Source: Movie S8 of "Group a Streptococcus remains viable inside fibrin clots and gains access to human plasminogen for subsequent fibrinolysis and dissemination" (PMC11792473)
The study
The authors trap Group A Streptococcus (GAS, Streptococcus pyogenes) in fibrin clots and film them live, in dishes and in a 3D engineered microvessel. They test the roles of human plasminogen (the precursor of plasmin, a protease that can act on fibrin) and of streptokinase, the GAS protein that activates plasminogen.

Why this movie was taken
It is one of the microvessel conditions. The vessel is lined with human umbilical vein endothelial cells (HUVECs) on a collagen I hydrogel. Wild-type GAS strain AP53, a skin-tropic patient isolate with a natural inactivating covS mutation, expresses mCherry (red). The bacteria were pre-incubated with human plasminogen (175 µg/mL) before being trapped in fluorescently labelled fibrin (green); the clots were then put in the vessel. A companion movie has plasminogen added at the time of imaging instead. Single panel, fluorescence over a grey transmitted-light image. The printed clock runs from 0 to 1080 min; 109 frames, so about 10 min apart. Scale bar 100 µm.

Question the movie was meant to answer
What, if anything, happens to the fibrin, the bacteria and the vessel over the recording, and when?

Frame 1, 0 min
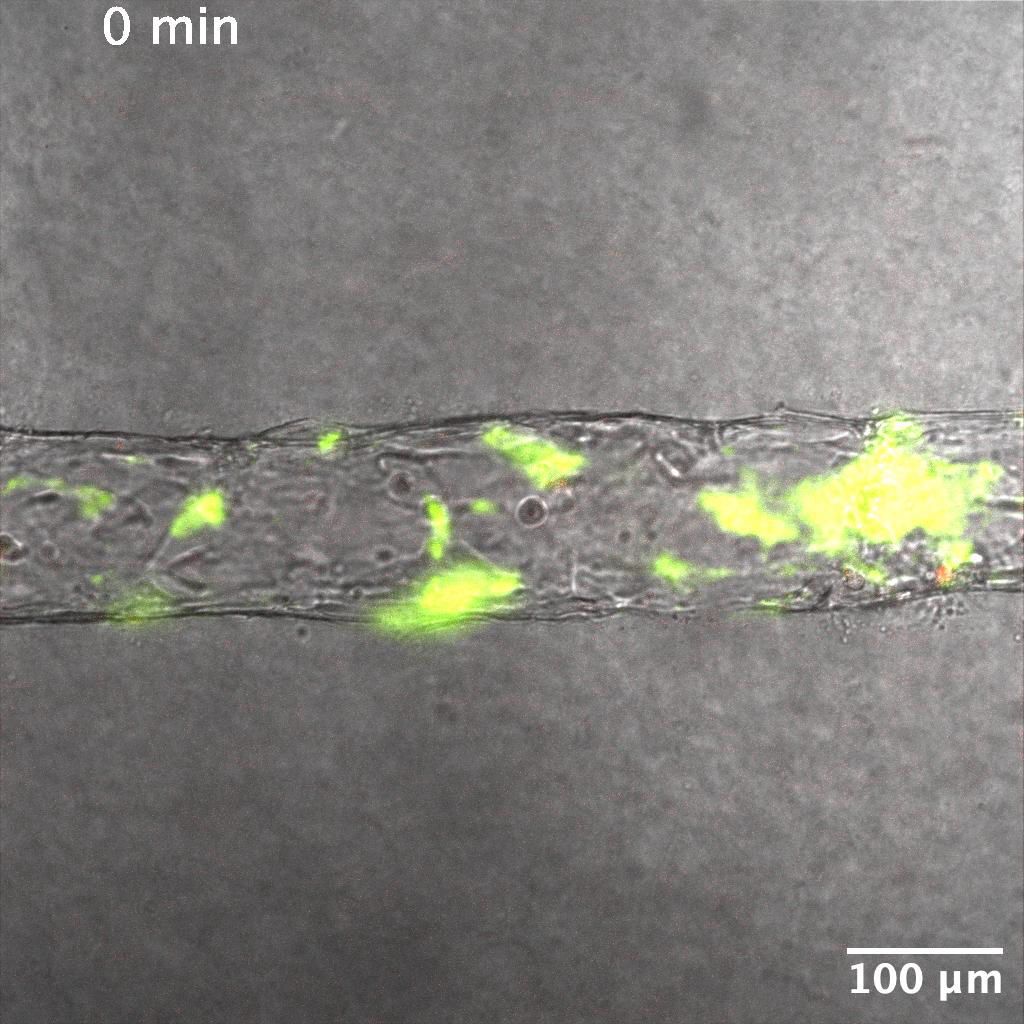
The endothelial cells form a tube about 125 µm wide in collagen I, standing in for a small human vessel that holds infected clot. Fibrin is the polymer mesh that seals wounds and can hold bacteria in place. Plasmin cuts it, but plasminogen is inactive until something activates it. AP53 captures human plasminogen on its surface through the M-protein PAM, and its secreted streptokinase then drives conversion of the PAM-bound plasminogen to plasmin by cleavage of one peptide bond (PMC8230121, PMC7948469). CovS mutants generally make more of several virulence factors, including streptokinase, and less of the protease SpeB. Pre-incubation should therefore load the bacteria with protease precursor before they are trapped, so the experiment asks whether they can dissolve their clot from within, and what then happens to them and to the endothelium.

At the start the fibrin is already in separate pieces, from small scraps to a mass spanning much of the lumen. Loading probably broke it up, though early lysis cannot be excluded. Signal in the mCherry channel stays in nearly fixed proportion to the fibrin signal, in small scraps and in the large mass alike, so this overlap is probably display colour or bleed-through and does not show where trapped bacteria lie. The clearest candidate bacteria are a distinct mCherry focus at the edge of the largest clot. Both walls are continuous, and the collagen looks uninvaded apart from small beads just outside the wall beside that clot.

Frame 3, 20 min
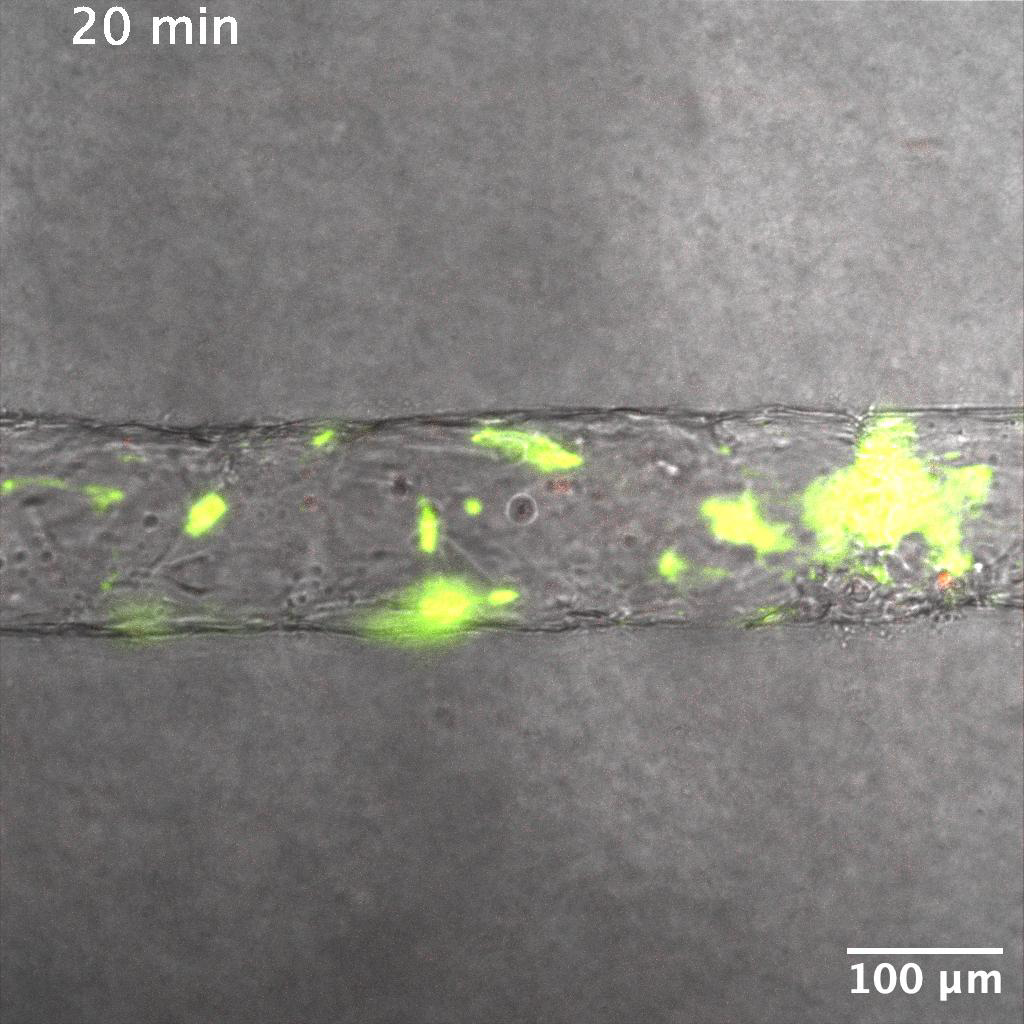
The fibrin is beginning to pull in or erode at its edges, but there is no general clearing yet. Small pieces have become narrower and smoother. The clot on one wall is drawing its free end out into a small bead on a thin link, and a wider gap divides the largest mass from its neighbour, while the cores stay bright. The area of bright fibrin has fallen by only about 7%. Plasmin could produce this by removing the thinnest mesh first; endothelial cells gripping fibrin could also compact it, and a focus change may sharpen some edges. The frames do not separate these.

The mCherry foci outside the fibrin persist without clear expansion, as expected when there has been time for perhaps one division at most.

The endothelial walls remain continuous, and the lumen appears roughly 10% wider, through real relaxation or gel swelling, or because the focal plane moved nearer its widest level. The beads just outside the wall beside the largest clot are still there, without mCherry; cell debris or blebs would fit.

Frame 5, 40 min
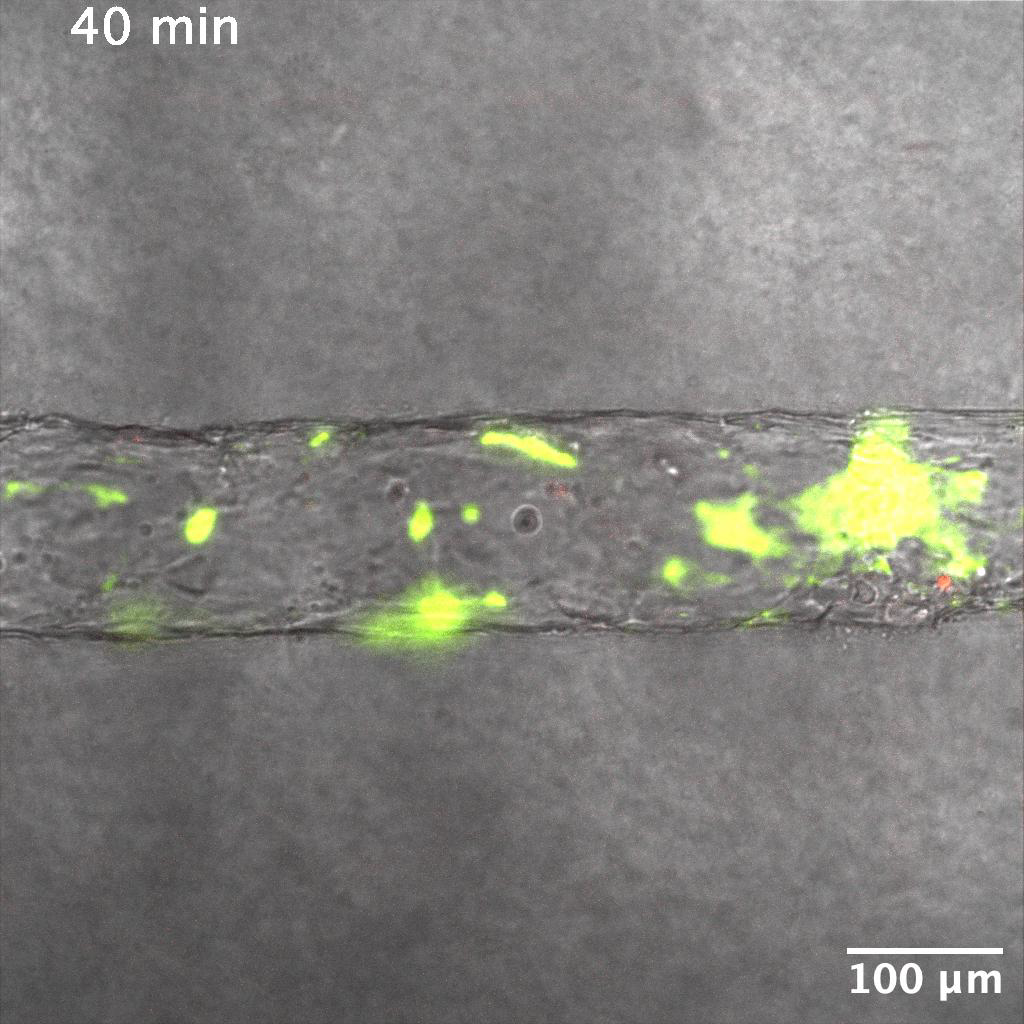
The smaller fibrin pieces keep shrinking into compact remnants, while the large clot still holds. The free rod in mid-lumen has shortened by roughly a third since 20 min and is rounding up, the piece along one wall has lost its frayed end, and a thin strand has receded. These changes progress steadily, so they are probably real. Plasmin cutting thin peripheral fibres would do this, and so would fibrin recoiling or being pulled together by attached endothelial cells. The cores stay bright, but near-saturated signal could hide some loss.

The largest mass has not cleared. Its edge now reaches slightly toward its neighbour as a hazy fringe, so the widening gap I noted at 20 min was not sustained and is weak evidence of lysis there. The fringe could be loosening mesh or fibrin shifting into focus.

The bacterial focus at that clot's edge persists without clear growth or dispersal. The endothelial walls remain continuous, and the lumen has stopped widening appreciably.

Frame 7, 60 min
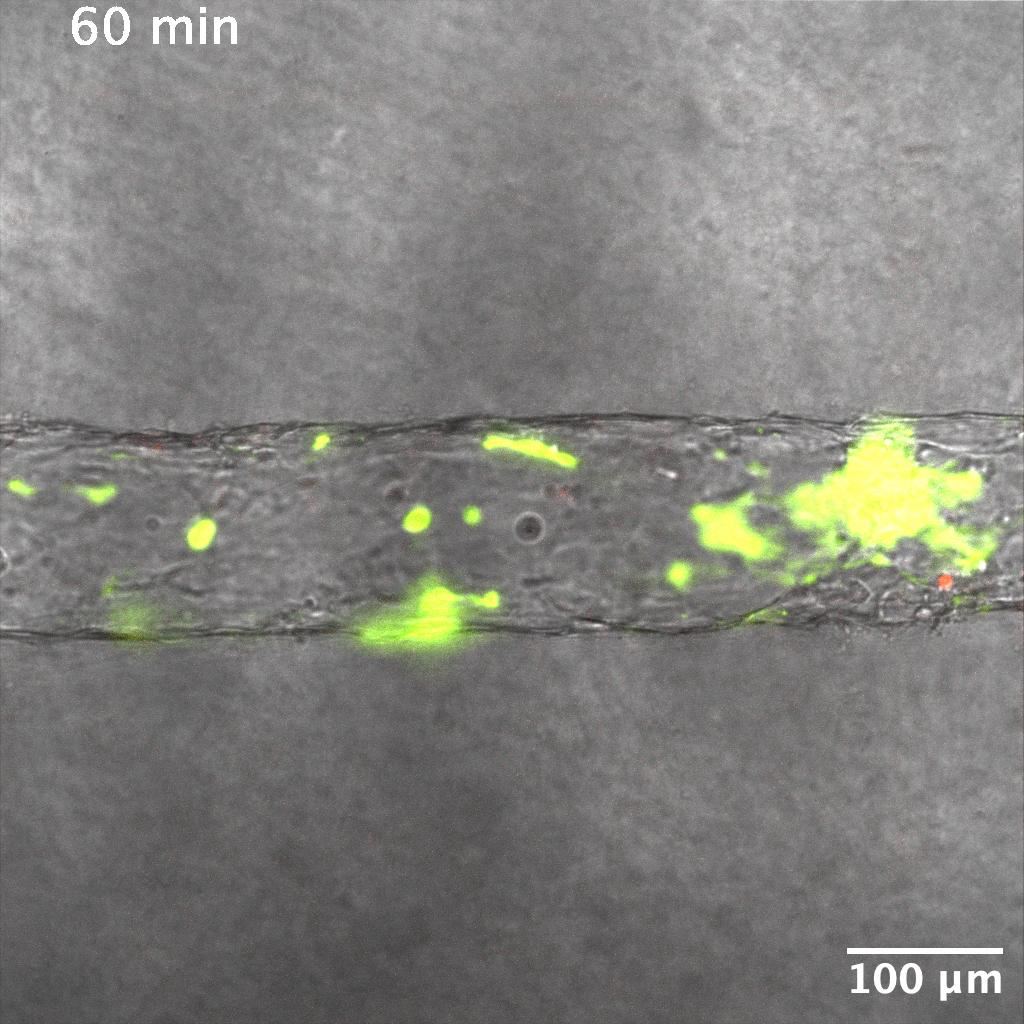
The small fibrin pieces are still compacting more clearly than they are dissolving. An elongated piece in mid-lumen has rounded into an oval, and two thin strands have drawn into short, dense remnants that stay bright. Shortening without obvious fading fits recoil or endothelial pulling at least as well as plasmin digestion, although plasmin could cut anchoring fibres and release tension. Rotation could explain part of the rounding.

The largest clot also persists, with only modest reshaping of its edges. Beneath it, the endothelial layer now forms a clearer ridge rising from the wall toward the fibrin, with rounded cells alongside. The cells are probably adhering to the clot and pulling on it, or being lifted by its contraction; early injury or a focus change could look similar. This makes cell-driven compaction more plausible, without excluding lysis.

The bacterial focus beside this clot remains compact, with no clear outgrowth or dispersal after an hour. The vessel walls remain continuous.

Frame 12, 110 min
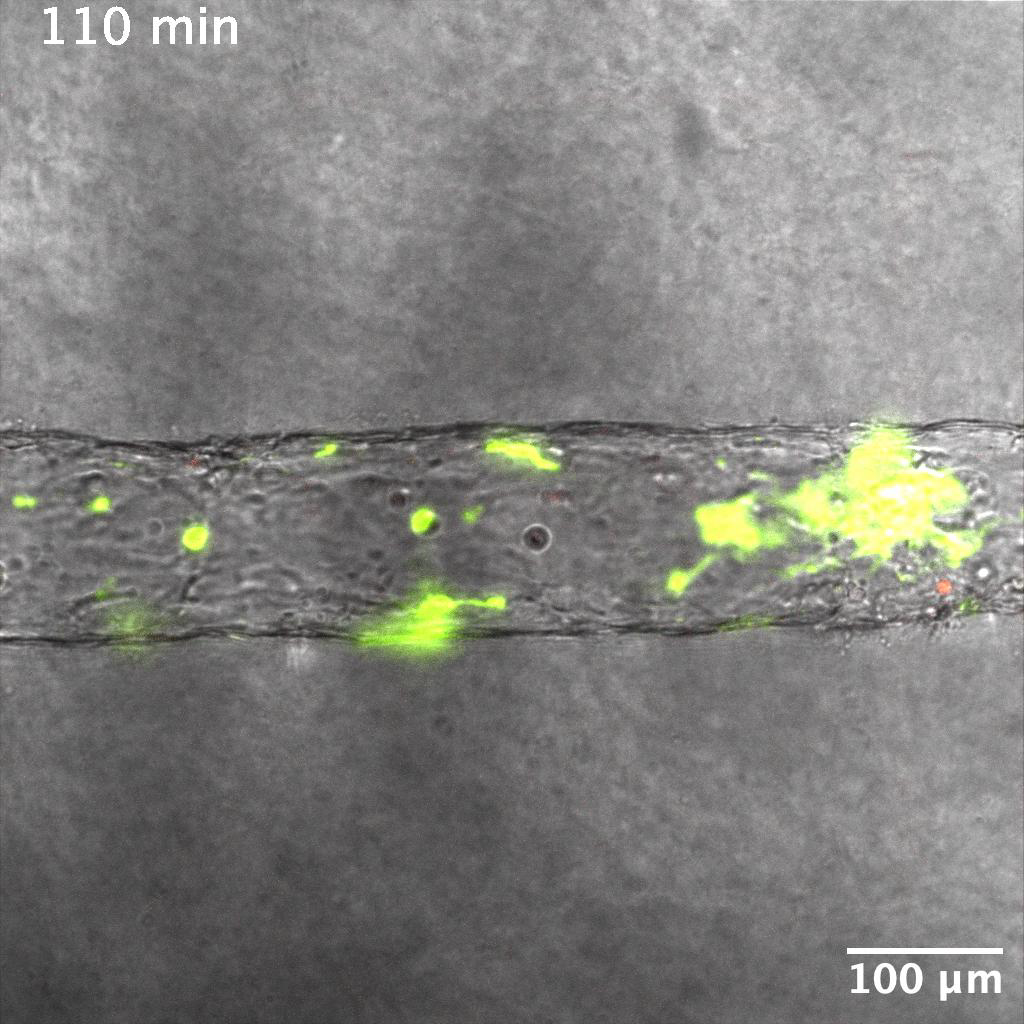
The fibrin is still mainly drawing together, with no wholesale dissolution by 110 min. The piece along one wall has become shorter and thicker, an elongated scrap has contracted, and the largest clot has withdrawn its side arm while its inner fringe now bridges to the neighbouring mass. The area of bright fibrin is about a fifth smaller than at the start, much of it from pieces becoming compact. One tiny mid-lumen remnant has dimmed and shrunk, the better candidate for local lysis, though it could be leaving focus. From about 80-90 min, a thin strand reaches from a small fragment toward that mass, and another links the wall clot to its bead. They are probably fibrin under tension, and they show that plasmin has not removed all the fine mesh.

Around the largest clot, the smooth endothelial ridge is less distinct and more rounded, refractile bodies have accumulated. Cells pulling on the fibrin and rounding up would fit, as would early bacterial injury. The mottled texture now visible over the clot core comes from the transmitted-light image as its focus changes, so it is not evidence of bacterial growth.

The separate mCherry focus has not expanded, despite time for possibly two or more divisions. Both walls remain continuous; their shared displacement is stage drift.

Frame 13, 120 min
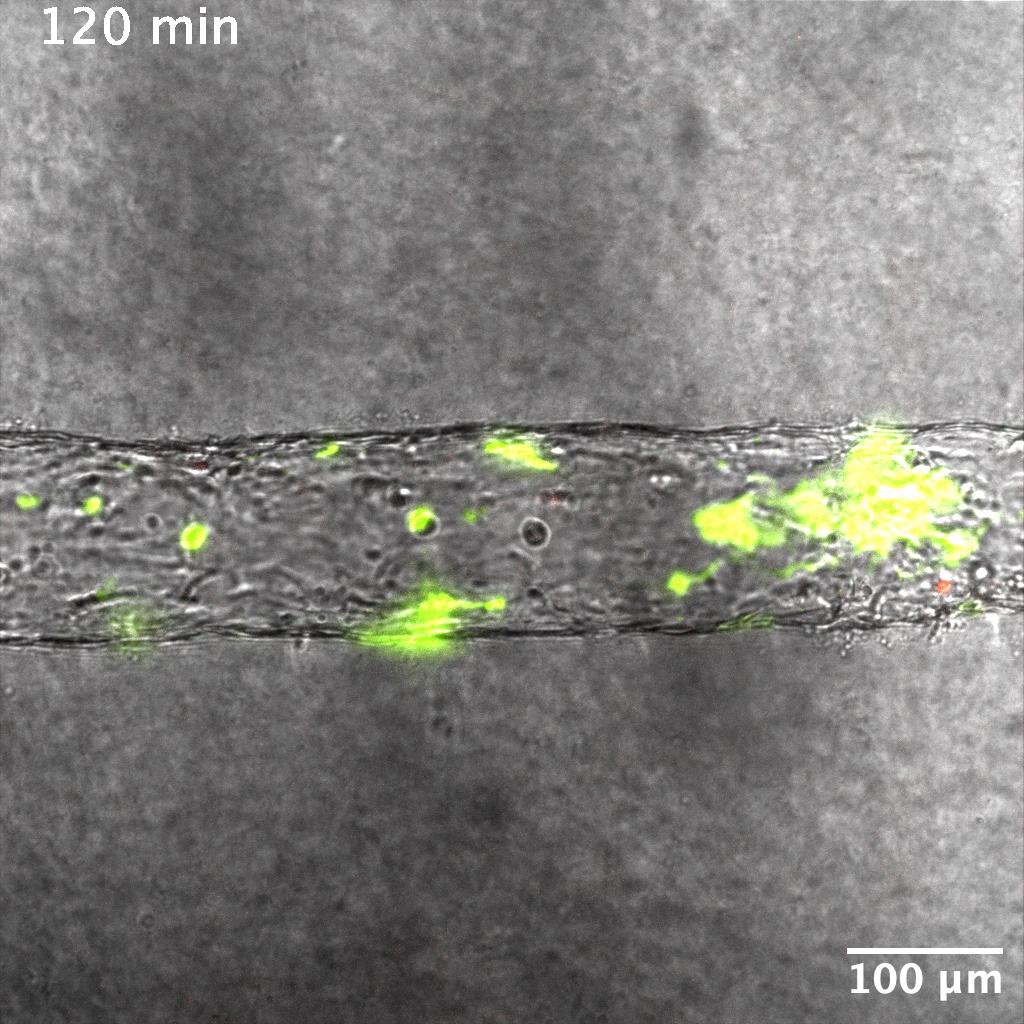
The system changed little over these ten minutes: the fibrin holds, so any plasmin the bacteria are generating is still not clearing the clots quickly. The large mass keeps its outline and bright core. The strand from the small fragment persists, with its tip stopping just short of the neighbouring clot. It may have been cut or have recoiled, though the gap is small and a focus shift has altered fine detail throughout the vessel.

The endothelial layer under the large clot stays disorganised, with rounded bodies and irregular cell borders, while both walls remain continuous. The small beads just beyond the wall there stand out more sharply. They have been in nearly the same place since the start, so this is not new invasion. They lack obvious mCherry, so cell blebs or debris are likelier than bacteria, although weakly labelled bacteria cannot be excluded.

The separate mCherry focus keeps the same size, about 13 µm across, and shows no outgrowth.

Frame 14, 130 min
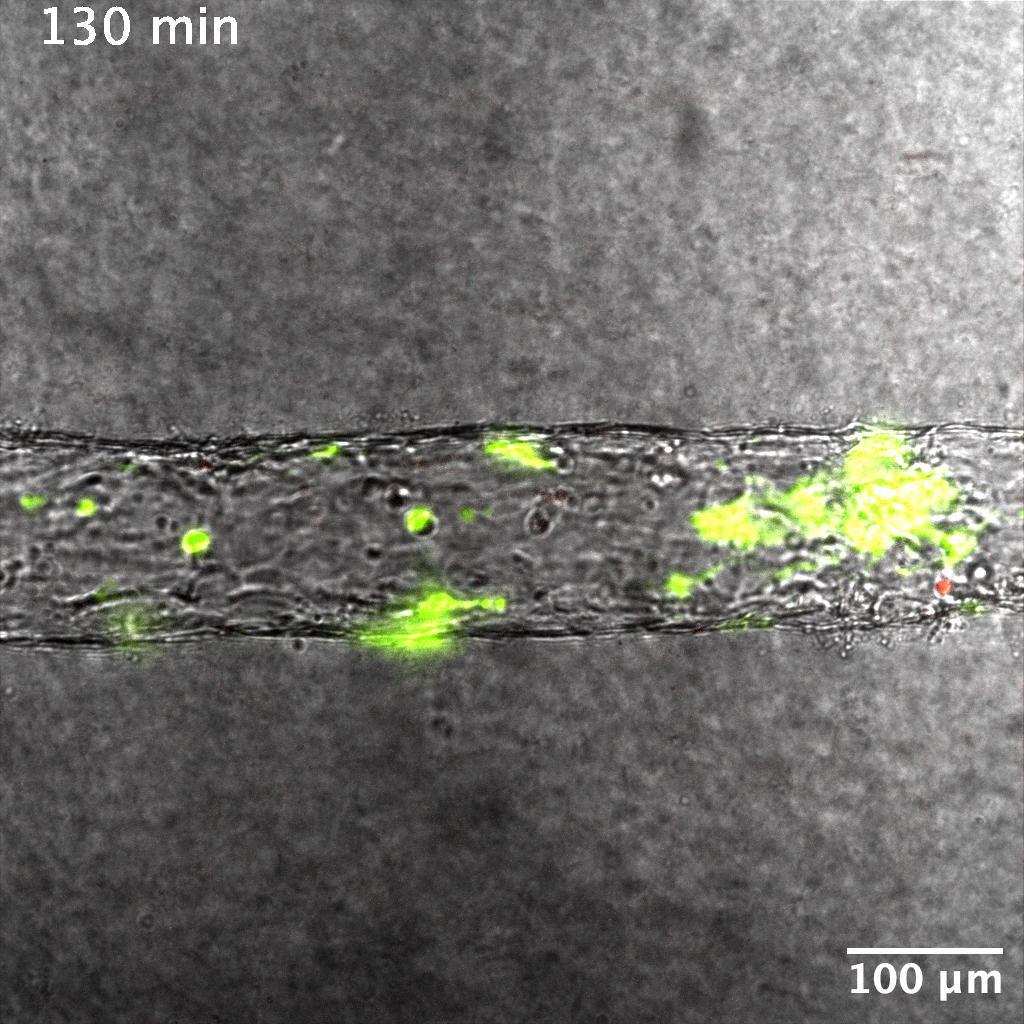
The fibrin is still being reshaped slowly rather than dissolved, and its total signal is unchanged over these ten minutes. The lobe of the large clot nearest the bacterial focus appears to join the core by a narrower neck, with refractile cell-like bodies in the notch. Because a focus change has sharply raised contrast over the whole vessel, the notch may simply be easier to see; local plasmin cutting or cells pushing into the junction would look alike. The strand on the small fragment is fainter, consistent with erosion or defocus. The wall clot's side arm has broken its smooth outline into a row of beads, as a thinning fibre would.

Two small fibrin remnants at the other end of the lumen have moved about 4-5 µm toward each other. Stage drift cannot explain opposite movements, so they are probably carried by motile endothelial cells, though loose pieces could also shift in the fluid.

The separate mCherry focus is crisper but the same size, with no outgrowth. The beads beyond the wall stand out more sharply but in nearly the same places and without obvious mCherry, so they do not establish invasion. Both walls remain continuous.

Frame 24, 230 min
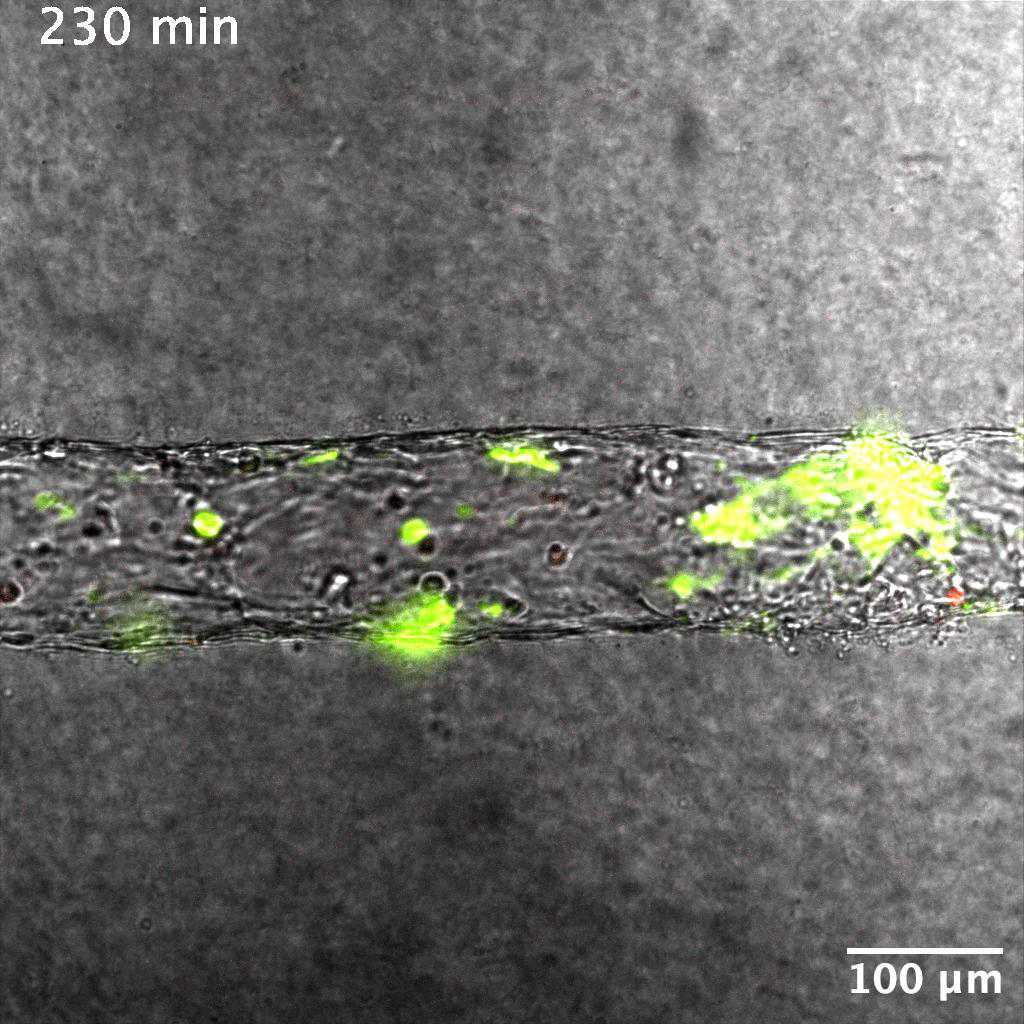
The fibrin is still being pulled apart and rearranged, but it is not being lost: its total signal is the same as at 130 min. The wall clot had lost its side arm by 150 min, when the beaded strand broke into separate fibrin beads while the main body compacted. Plasmin may have severed the thin arm, but endothelial traction could have torn it. The largest clot has drawn in on its side toward the bacterial focus, and a dimmer patch has opened in its opposite arm. Thinning by lysis could produce that patch, as could cells lying over or displacing the mesh. Stable total signal favours rearrangement, although near-saturated cores could hide some loss.

The two small remnants I saw converging now form one loose, dimmer cluster, while the rounded mid-lumen piece has moved separately; cell-borne transport remains likely. More rounded bodies occupy the lumen, a few with faint mCherry-channel signal, and coarse granular material persists beneath the largest clot. Endothelial rounding or early injury would fit, but the walls remain continuous.

The separate mCherry focus has shifted by roughly 10 µm toward the wall without expanding. The frames therefore show no obvious bacterial outgrowth by 230 min, although growth inside bright fibrin could be hidden.

